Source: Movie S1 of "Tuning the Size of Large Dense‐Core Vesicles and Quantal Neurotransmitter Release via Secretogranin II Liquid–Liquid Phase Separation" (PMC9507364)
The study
The authors ask whether secretogranin II (SgII), a protein inside large dense-core vesicles, affects these vesicles and what they release, using cultured adrenal chromaffin cells from adult mice.

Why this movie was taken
It is the control recording, of cells carrying a scrambled shRNA, for comparison with SgII-knockdown cells. Cells also express NPY-pHluorin, a vesicle cargo tagged with a pH-sensitive fluorescent protein: dark at pH 5.5 (inside the vesicle), fluorescent at pH 7.4 (outside the cell). Single greyscale panel, TIRF microscopy (only the layer next to the coverslip is lit), 53 ms exposure per frame; playback timing is not stated. The label "2Ca SE" probably means standard external solution with 2 mM calcium; in these experiments 70 mM KCl was used as the stimulus, but its timing here is not stated. Scale bar 5 µm.

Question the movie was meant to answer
What does the NPY-pHluorin signal near the coverslip do over the recording, where, and with what time course?

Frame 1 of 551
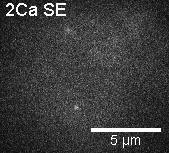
The membrane on the underside of a chromaffin cell appears to be at rest, with almost all its NPY-pHluorin either quenched inside acidic vesicles or out of reach of the TIRF field. The cell stores catecholamines and peptides in large dense-core vesicles, whose proton pumps keep the lumen near pH 5.5, where granins such as SgII help condense the cargo. In chromaffin cells generally, depolarisation opens voltage-gated calcium channels, and calcium acting through synaptotagmin drives SNARE-mediated fusion of vesicles docked at the plasma membrane. Once a fusion pore opens, protons escape and NPY-pHluorin should light up abruptly; the spot then fades as the peptide diffuses away, or as the pore recloses and the vesicle reacidifies. This recording of a scrambled-shRNA cell should therefore show where and when vesicles fuse, and how long cargo lingers, when SgII is present.

For now the footprint gives only a weak, uneven haze, probably incompletely quenched reporter plus autofluorescence, so docked vesicles cannot be counted. Two faint spots stand out, one beneath the lower part of the cell and a weaker one on the opposite side. They could be poorly acidified vesicles, cargo left at the surface by earlier fusion, or spontaneous release; one frame cannot separate these.

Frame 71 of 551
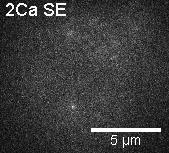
The chromaffin cell still shows no clear exocytosis: no site brightens abruptly, as it should when a fusion pore opens and NPY-pHluorin is neutralised, though a very brief event could have been missed. The fusion machinery is probably idle because calcium entry is low, which fits a cell not yet depolarised.

The bright spot beneath the lower part of the cell persists with only flickering intensity and wanders about 0.2 µm, mostly early on, then stays near its new position. The weaker spot opposite does not shift with it, so whole-cell drift is an unlikely cause. If frames were taken back to back at 53 ms, this spans at least 3.7 s, which argues against freshly released, freely diffusing peptide. A poorly acidified vesicle, loosely tethered or hemmed in by cortical actin, or a retrieved compartment still near neutral pH, would fit better; cargo stuck at the surface remains possible.

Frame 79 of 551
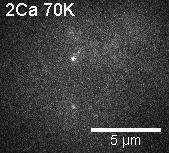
The chromaffin cell has begun to release cargo. The on-screen label switches to 70K at frame 74, supporting the earlier reading of a resting cell. High potassium should depolarise the membrane and open calcium channels, letting calcium trigger fusion of vesicles already docked and primed.

The first candidate fusion flares in the very frame of the label change, at or beside the weaker pre-existing spot, and falls nearly to its former level one frame later. If frames are consecutive, cargo escaped or was requenched within roughly 0.1 s; rapid escape of this small peptide through a widening pore seems likelier, since reacidification usually takes seconds. One frame leaves little time for solution to arrive and depolarise the cell, so this flash may be spontaneous, or the label may have been placed where the response begins; the matching recording also flashes in the frame its label changes.

A second vesicle, about 1.9 µm away, lights up at frame 77 from a previously dark site and keeps brightening to frame 79, as expected if its pore opened and the lumen is still neutralising. Its fade is not yet visible. The persistent lower spot shows no comparable flare, so it probably was not a vesicle that fused here.

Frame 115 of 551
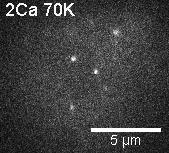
The depolarised chromaffin cell is now fusing vesicles at scattered sites, and they handle their cargo in two ways. Three empty quickly. One toward the upper right of the footprint opens at frame 83, is very bright at 84–85 and is gone by 87, so its NPY-pHluorin shone for about 0.2 s if frames are consecutive. A weaker vesicle on the left (frames 83–90) and another beneath the upper part of the cell (86–92) each last about 0.4 s. Rapid peptide escape through a dilating pore explains all three best.

The vesicle that was bright at frame 79 instead stays compact through frame 115 (about 2 s after opening). A second, about 1.9 µm away, opens at frame 87, is bright by 91 and also persists, with a much fainter companion about 1.4 µm from it. Their lumens are evidently neutral, but NPY leaves little or not at all, probably because the pore stays narrow or has resealed before reacidification; in chromaffin cells generally, fused vesicles can keep an open pore or close it anywhere from about 0.05 to 30 s later [PMC11166961]. A slowly dissolving core is another possibility.

By frame 115 a softer spot appears about 0.4 µm from the earlier bright flash, probably a separate fusion. The lower spot still does not flare.

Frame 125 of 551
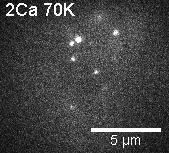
The depolarised cell keeps fusing vesicles, now two almost together. One lights up at a previously dark site by frame 120. About 0.5 µm away a second appears faintly at frame 122 and becomes the brightest spot by frame 125. That gap is wider than a typical chromaffin vesicle (a few hundred nanometres at most), so these are probably separate fusions rather than one vesicle opening into another. A shared calcium-rich patch or release site could explain the pairing, as could chance.

Both brighten over several frames (at least 0.1–0.2 s if consecutive), suggesting neutralisation through narrow pores, or vesicles settling deeper into the TIRF field. The second also looks wider, which could be NPY starting to spread or simply its brightness.

The softer spot near the earlier flash brightened by frame 117 and persists, supporting a separate, cargo-retaining fusion. The two older lit vesicles remain, one perhaps dimmer, so most cargo is still retained. A faint, diffuse spot at the upper edge at frame 125 may be another fusion.

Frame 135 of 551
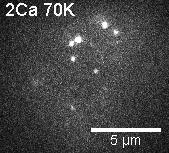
The depolarised cell fuses another vesicle near the upper edge of its footprint. The site is dark at frame 132, lit at 133 and bright by 134–135, so NPY-pHluorin is neutralised within about 0.15 s if frames are consecutive, as expected when a pore opens. Its fate is not yet visible.

None of the bright vesicles goes dark; only the faint companion near the frame-91 vesicle is sinking into the background. The brighter member of the close pair stays compact for ten more frames (about 0.5 s), so its earlier width probably reflected brightness rather than escaping NPY. Retention therefore outlasts brief release among the sites lit now, probably through narrow or resealed pores. The frame-91 vesicle has dimmed modestly, which could be slow leakage, reacidification or a small retreat from the coverslip; bleaching is less likely, because the frame-79 vesicle has not dimmed.

The diffuse spot at the upper edge never sharpens and is already fading, about 0.5 s after it appeared; a similar one appears at the left by frame 132. Freely diffusing peptide should disperse sooner, so these may be vesicles fusing where the membrane curves away from the glass, though trapped cargo is possible.

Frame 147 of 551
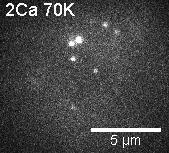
The cell's most recently fused vesicle, near the upper edge, has begun to lose its NPY-pHluorin after about half a second of retention. It stays bright to about frame 143, then falls in place to some 60% by 147, a loss over about 0.2 s if frames are consecutive. With no visible spreading cloud, escape through a pore that is starting to widen is probable. Resealing with unusually quick reacidification is also possible.

Its neighbour about 0.9 µm away, lit since frame 115, fades more gradually, to about half its signal by 147, which suggests slow leakage through a restricted pore. Both may be emptying independently, or the local membrane may be lifting from the glass. Bleaching or focus loss across the footprint is unlikely, because the close pair stays bright and compact. The two oldest lit vesicles also persist, at least 3 s after opening, so their cargo remains largely trapped.

The diffuse left-hand spot weakens too. At the lower right a dark site lights abruptly at frame 138 and is fading by 140, probably a small fusion that emptied within about 0.15 s.

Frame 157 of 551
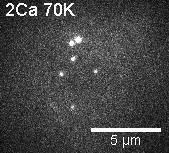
The depolarised cell opens one more vesicle while the two near the upper edge finish losing their signal. The new site, about 1.4 µm from the vesicle lit since frame 79, is dark at frame 150, lit by 152 and still compact at 157. Its NPY has therefore stayed mostly in place for about 0.3 s if frames are consecutive, too short to tell slow leakage from lasting retention.

Of the two fading upper vesicles, the brighter drops to a faint smear by frame 149 and is gone by 150, whereas its neighbour lingers and disappears by 157. This staggered ending favours independent emptying over the local membrane lifting. The quick final loss could be late pore widening, though movement out of the TIRF field remains possible.

The close pair stays bright, and the two oldest lit vesicles persist for roughly 3.5–4 s. The dimmer of these flickers without further decline, so continuing leakage, reacidification or bleaching there must be slow.

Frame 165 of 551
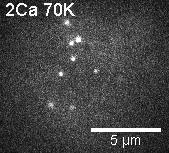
The depolarised cell goes on recruiting fresh fusion sites, opening two probable new vesicles at opposite ends of its footprint, with different rise times. Near the upper edge, about 1.5 µm from the close pair, a vesicle is dark at frame 161, faint at 162 and bright by 164, so its NPY-pHluorin is neutralised within about 0.15 s if frames are consecutive.

Toward the lower left, about 1.5 µm from the old resting spot, signal builds over frames 158–162 from a faint haze and stays soft. That slower rise could reflect a narrow pore passing protons, or a vesicle settling deeper into the TIRF field; a site farther from the glass would explain the softness.

The vesicle opened around frame 152 is still compact after about 0.7 s, outlasting the early flashes and favouring retention. The older vesicles also hold their cargo, though the close pair may be dimming slightly. Fusion is therefore outpacing signal loss.

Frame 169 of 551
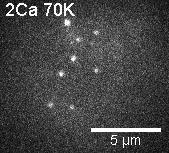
The close pair of vesicles, which had held their NPY-pHluorin since about frames 120–125, now lose most of it almost together. The dimmer member starts to fall at frame 167 and is nearly gone by 168–169; its brighter neighbour drops more slowly and is below half by 169. After more than 2 s of retention, if frames are consecutive, a loss beginning this sharply is too fast for typical reacidification and fits delayed widening of the pores. A faint haze around the pair was already there before the loss and does not swell with it, so it gives no sign of escaping peptide. The near-synchrony suggests a shared local trigger, perhaps calcium or actin tension, although local retreat from the glass or coincidence is possible. Other vesicles stay lit, so bleaching or focus loss is unlikely.

The newest upper-edge vesicle keeps brightening to about frame 168, so its neutralisation, or its approach to the membrane, continues beyond the initial 0.15 s rise. Another probable fusion appears at 169, about 1.4 µm from the brighter pair member and at the same site as the brief release at frames 86–92, so a second vesicle may be using that release site; one frame cannot confirm it.

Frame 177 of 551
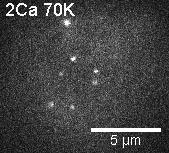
The depolarised cell is now losing lit cargo faster than new fusion replaces it, reversing the balance noted at frame 165. The close pair finishes emptying by frame 172. The candidate fusion at 169 is already gone at 170, so if it was real, its cargo escaped within about 0.1 s, as in the earliest flash.

The vesicle opened around frame 152 holds its NPY for roughly 1.1 s if frames are consecutive, then dims in place from about 172 to a faint remnant at 177. A delayed increase in pore permeability would explain this, though requenching or retreat from the glass remains possible. Bleaching alone is unlikely, since the vesicle lit since frame 79 is still bright after about 5 s.

One vesicle probably opens about 0.8 µm from the vesicle lit since frame 91: dark at 172, faint at 173 and retained through 177. That older neighbour flickers over these frames with no clear step, but it has lost about a quarter of the signal it had at frame 115, so it is probably leaking or requenching slowly. The upper-edge vesicle stays bright.

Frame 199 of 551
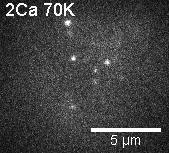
The depolarised cell opens two more vesicles while several older ones lose signal slowly, so exocytosis continues alongside partial cargo retention. One vesicle near the lower right edge goes from dark at frame 177 to lit but soft at 181, then fades in place and is gone by 192 (under 0.8 s if frames are consecutive). The other, about 1 µm from the vesicle lit since frame 91, is dark at 192, faint at 195 and bright by 199, consistent with lumen neutralisation or approach to the glass.

The lower-left vesicle dims from 177 and is lost by 192, while the one opened around 152 is already gone by 181. Gradual leakage through restricted pores is probable. The frame-91 vesicle and its newer neighbour also weaken by 199. For the older one, lit for over 5 s, reacidification after resealing is now plausible. The frame-79 vesicle remains bright after about 6 s, so uniform bleaching cannot explain the losses.

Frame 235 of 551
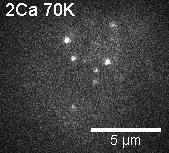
The depolarised cell is still recruiting vesicles, while the vesicle near the upper edge that opened around frame 162 finally loses its NPY-pHluorin. It is still bright at 205, a faint, soft patch at 211 and gone by about 217, so more than 2 s of retention ends in a loss lasting roughly 0.6 s if frames are consecutive. Late widening of a restricted pore is probable, though retreat from the glass is possible.

A new vesicle opens about 1.4 µm from the frame-79 vesicle: dark at 233 and at full strength one frame later, so its lumen is neutralised within about 0.05 s, faster than the gradual rises seen at several earlier sites and consistent with a pore that opens readily. A softer spot that rises near the upper right edge from frame 230 is probably another fusion.

The vesicle opened around 195 stays bright for about 2 s, and the frame-79 vesicle for about 8 s, so some cargo is durably trapped. The frame-91 vesicle and its neighbour flicker around a continuing slow decline, the former now at roughly 60% of its early signal. Slow leakage or gradual reacidification after resealing would explain this; uniform bleaching would not, because the frame-79 vesicle keeps its signal.

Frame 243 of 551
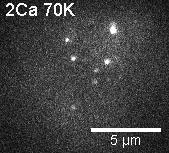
The depolarised cell has opened a strongly fluorescent vesicle about 0.35 µm from the soft spot near its upper right edge. The soft patch stretches toward the new site at frame 238, and the vesicle is bright at 239 and at its plateau by 240. NPY-pHluorin is therefore neutralised within roughly 0.1 s if frames are consecutive, and most stays in place at 243. The older signal survives as a shoulder, so a second vesicle is likelier than the first one shifting. This spacing is close to a large vesicle's diameter, so the newcomer may have fused with its already open neighbour (compound exocytosis), although two adjacent fusions with the plasma membrane would look the same.

The vesicle that opened at 234 is already losing signal: it stays bright to about 240, then shrinks to a smaller, dimmer spot by 243. Partial NPY escape is probable, with requenching or retreat from the glass as alternatives. The frame-79 and frame-195 vesicles hold theirs, so this loss is specific to that vesicle.

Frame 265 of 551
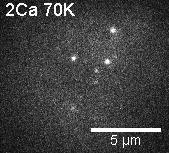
The depolarised cell goes on losing cargo from recently opened vesicles, while fusion yields two brief events and no new lasting site. The vesicle that opened at frame 234 finishes the loss noted at 243: it is gone by 247, so its signal falls from bright to nothing in about 0.35 s if frames are consecutive. That is quick for reacidification and fits late pore widening. About 0.7 µm away, at the site of the first flash and of the weaker resting spot, a vesicle flares at 247–248 and is nearly gone by 251.

The sharpest release comes at frame 262, about 1.4 µm from the frame-79 vesicle: a dark site lights as brightly as any and falls to about a fifth one frame later. Its NPY probably left within about 0.05–0.1 s through a pore that widened at once.

At the upper right, the older shoulder fades over frames 246–251 while the newer vesicle stays compact, then starts to dim in place from about 262. These separate time courses support two compartments but leave compound exocytosis unresolved. Little bleaching or focus loss is involved, because the frame-79 and frame-195 vesicles stay bright, the former for nearly 10 s, probably behind very narrow or resealed pores.

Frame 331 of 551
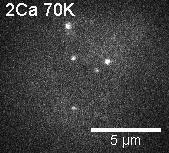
The depolarised cell still fuses vesicles, but sparsely: one clear lasting opening in about 3.5 s if frames are consecutive, probably because few primed vesicles remain or calcium channels are inactivating. This vesicle, near the upper left edge, is dark at frame 327 and bright by 330–331. The weak spot seen there at rest had faded during the burst, has since returned and now lies only about 0.4 µm away; it remains distinct, so this is probably a separate fusion. A one-frame flash about 1.2 µm from the lower spot at frame 269 is probably another vesicle emptying at once. A weak spot between the frame-79 and frame-195 vesicles, visible from about 293 and faint by 331, is perhaps a deeper vesicle leaking slowly.

The upper-right vesicle completes the loss begun near 262 and is gone by about 274. The whole decline takes about 0.6 s, favouring late pore widening over reacidification. The frame-91 vesicle's neighbour fades into noise after a slow decline lasting several seconds.

The frame-195 vesicle stays bright after about 7 s. The frame-79 vesicle flickers but is nearly as bright as in its first seconds, after about 13 s, so its cargo is still trapped at neutral pH.

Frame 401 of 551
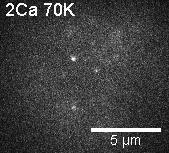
The depolarised cell is now mostly clearing cargo: two brief fusions are evident in about 3.7 s, if frames are consecutive, while two bright vesicles go dark. The first, midway between the upper-left and frame-79 vesicles, lights fully in one frame at 337 and is gone by 346, so its NPY left within about 0.5 s. The second, a softer spot at the lower right, is lit only from 371 to 376 (about 0.3 s). Both fit pores that widened soon after opening.

The vesicle opened around frame 195 stays bright to about 392 and is gone by 401. An end within about 0.4 s, after roughly 10 s of retention, fits delayed pore widening better than reacidification, though retreat from the glass is possible. The upper-left vesicle instead holds its signal until 366, then fades over 1–2 s, stretching toward its faint neighbour; slow leakage or requenching could both explain this.

The frame-79 vesicle survives with little dimming after about 17 s, so bleaching cannot explain these losses. The frame-91 vesicle and the resting-phase lower spot persist weakly, flickering.

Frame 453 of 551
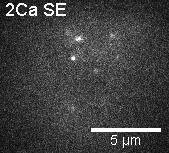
The chromaffin cell keeps fusing vesicles after the label returns to standard external solution at frame 416, so exocytosis outlasts the nominal stimulus. Lingering potassium or incompletely cleared calcium is the probable cause, although spontaneous fusion is possible. At the upper right, a site dark at frame 437 is very bright by 439, holds its signal to about 448 and is only a faint remnant at 453. If frames are consecutive, its NPY-pHluorin stayed for about 0.5 s and then left within about 0.3 s, favouring a pore that widened after a short delay over reacidification.

A second vesicle, dark at 451 and bright at 452, opens about 1.4 µm from the frame-79 vesicle, within about 0.1 µm of where the brighter member of the close pair emptied by 172. Release sites may therefore be reused, though chance overlap is possible. Its signal is elongated, which could be NPY spreading sideways or two adjacent fusions.

The frame-79 vesicle remains compact and bright after about 20 s, so returning to SE has not visibly requenched it; its cargo is still trapped in a neutral compartment. The frame-91 vesicle and the lower spot remain faint.

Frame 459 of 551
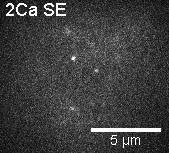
The newest vesicle, about 1.4 µm from the frame-79 vesicle, empties almost completely. Its NPY-pHluorin falls from bright at frame 453 to a dimmer, broader smear one frame later, lingers faintly at 455–456 and is nearly gone by 457. The widening while it dims supports NPY spreading sideways under the cell, making two adjacent fusions less likely as the explanation for its elongation. Having been dark at 451, the vesicle was lit for only about 0.25 s if frames are consecutive. Loss this fast, with spreading, fits a pore that widened freely and argues against requenching. The faint residue probably reflects peptide slowed in the narrow cleft against the glass, or the last of the core leaving.

The upper-right vesicle's remnant also disappears by 455, completing its release. No new fusion is evident. The frame-79 vesicle stays bright beside these losses, so the cell still shows both full release and prolonged retention within a few micrometres. The frame-91 vesicle and lower spot only flicker.

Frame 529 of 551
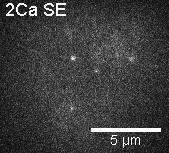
The chromaffin cell is settling back toward rest in standard solution, with little visible exocytosis over about 3.7 s if frames are consecutive. This fits calcium being cleared as the membrane repolarises. A faint one-frame flash beside the weak upper-left spot at frame 495 could be a very brief release but is barely above the background. One probable late fusion appears near the right edge: a site about 4 µm from the frame-79 vesicle is dark to frame 525 and holds a soft spot from 527 through 529. Residual calcium or spontaneous release could explain it, and its fate is not yet visible.

The frame-79 vesicle is still compact at 529, perhaps slightly dimmer but within its usual flicker, about 24 s after opening and about 6 s after the label change. Its lumen has therefore not measurably reacidified. A narrow pore that passes protons but holds back NPY is probable; a resealed vesicle with weak proton pumping, or cargo held in an undissolved core, would look the same. The frame-91 vesicle, the lower spot and a soft upper-left spot only flicker.

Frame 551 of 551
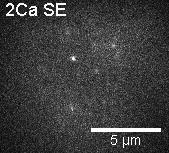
The chromaffin cell ends the recording not fully at rest: in standard solution it opens another vesicle, about 3 µm from the frame-79 vesicle. This site is dark at frame 529 and bright by 533, so its NPY-pHluorin is neutralised within about 0.2 s if frames are consecutive. It stays compact through 547 (at least 0.7 s) and looks dimmer at 551, perhaps early leakage, though one frame cannot separate that from flicker. Residual calcium or spontaneous fusion could drive it.

The soft right-edge spot persists at 533 and is gone by 536. Having been dark at 517, it was lit for under 1 s, which favours peptide escape over reacidification, though retreat from the glass is possible.

The frame-79 vesicle is fully bright after about 25 s, so its slight dimming at 529 was flicker and its cargo remains trapped at neutral pH. This control cell thus combines sub-second release, delayed loss and lasting retention; the movie alone cannot assign any of these to SgII.

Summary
This chromaffin cell stores NPY-pHluorin in acidic dense-core vesicles, where it is quenched. Depolarisation should admit calcium, which drives SNARE-mediated fusion; an open pore neutralises the lumen and unquenches the reporter. Times assume consecutive 53 ms frames. For about 4 s in standard solution, the cell showed no clear fusion, only faint persistent spots. Candidate fusion began in the very frame of the 70K label (frame 74), and the first retained vesicle opened at 77. Of about 35 candidate openings, 19 came in the first 5 s of the 70K label, 8 in the next 5 s and 4 in its last 7.5 s, perhaps because primed vesicles were depleted or calcium channels inactivated. Four more followed the return to standard solution (frame 416, about 22 s) until the end at 29 s. Some new sites reached strong signal within one frame, many in about 0.1–0.2 s, a few more slowly. Some vesicles flashed for one to ten frames, probably emptying through widening pores. Others held NPY for 1–10 s and then lost it, often abruptly; a few declined over many seconds. One vesicle stayed lit for about 25 s.

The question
NPY-pHluorin signal appears as discrete spots, mostly at previously dark sites, almost all after the 70K label. About three quarters lie in the upper half of the footprint. The movie answers where and when clearly: frame 1 shows rest, 74–173 the burst, 274–415 the decline and 416–551 residual fusion. It answers the time course only partly. Signal lasts from one frame to about 25 s, but timing depends on unstated playback, bright spots are clipped so early partial loss can hide, and fading cannot be assigned firmly to release, reacidification or retreat from the glass. The label may mark the response rather than solution arrival, so latency is uncertain. Frames 452–457, where signal widens while dimming, best support escape. SgII's role cannot be judged from one cell, especially with a possible file swap.

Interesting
1. The frame-79 vesicle stayed compact and bright to frame 551 while neighbours went dark. Its summed signal, partly clipped, fell only about a tenth, as did the unclipped lower spot, so bleaching is minor. Its cargo is probably trapped behind a narrow or resealed pore; I am confident of the retention, not its cause. Brief pH 5.5 washes would quench a lumen open to the outside but not a resealed one; bafilomycin would test proton pumping.

2. Several vesicles lost signal abruptly after seconds of retention, and the close pair did so almost together (frames 166–172). Pores may widen late, perhaps under shared calcium or actin tension. I am moderately confident of delayed release, but synchrony in one pair could be chance. A pH-insensitive cargo tag with a membrane dye would separate emptying from retreat; actin or dynamin inhibitors, and many pairs against randomised timing, would test the trigger.

3. Some fusions returned to earlier sites: frames 86 and 169 at the same spot, 122 and 452 about 0.1 µm apart. Near the upper right, a vesicle opened about 0.35 µm from a lit spot (frames 238–240), possibly compound exocytosis. Confidence in lasting release sites is low, because crowding in the upper footprint explains much of the overlap. Mapping many cells against labelled calcium channels or SNARE clusters would test reuse; an extracellular fluid tracer with super-resolution imaging could show whether adjacent vesicles connect.

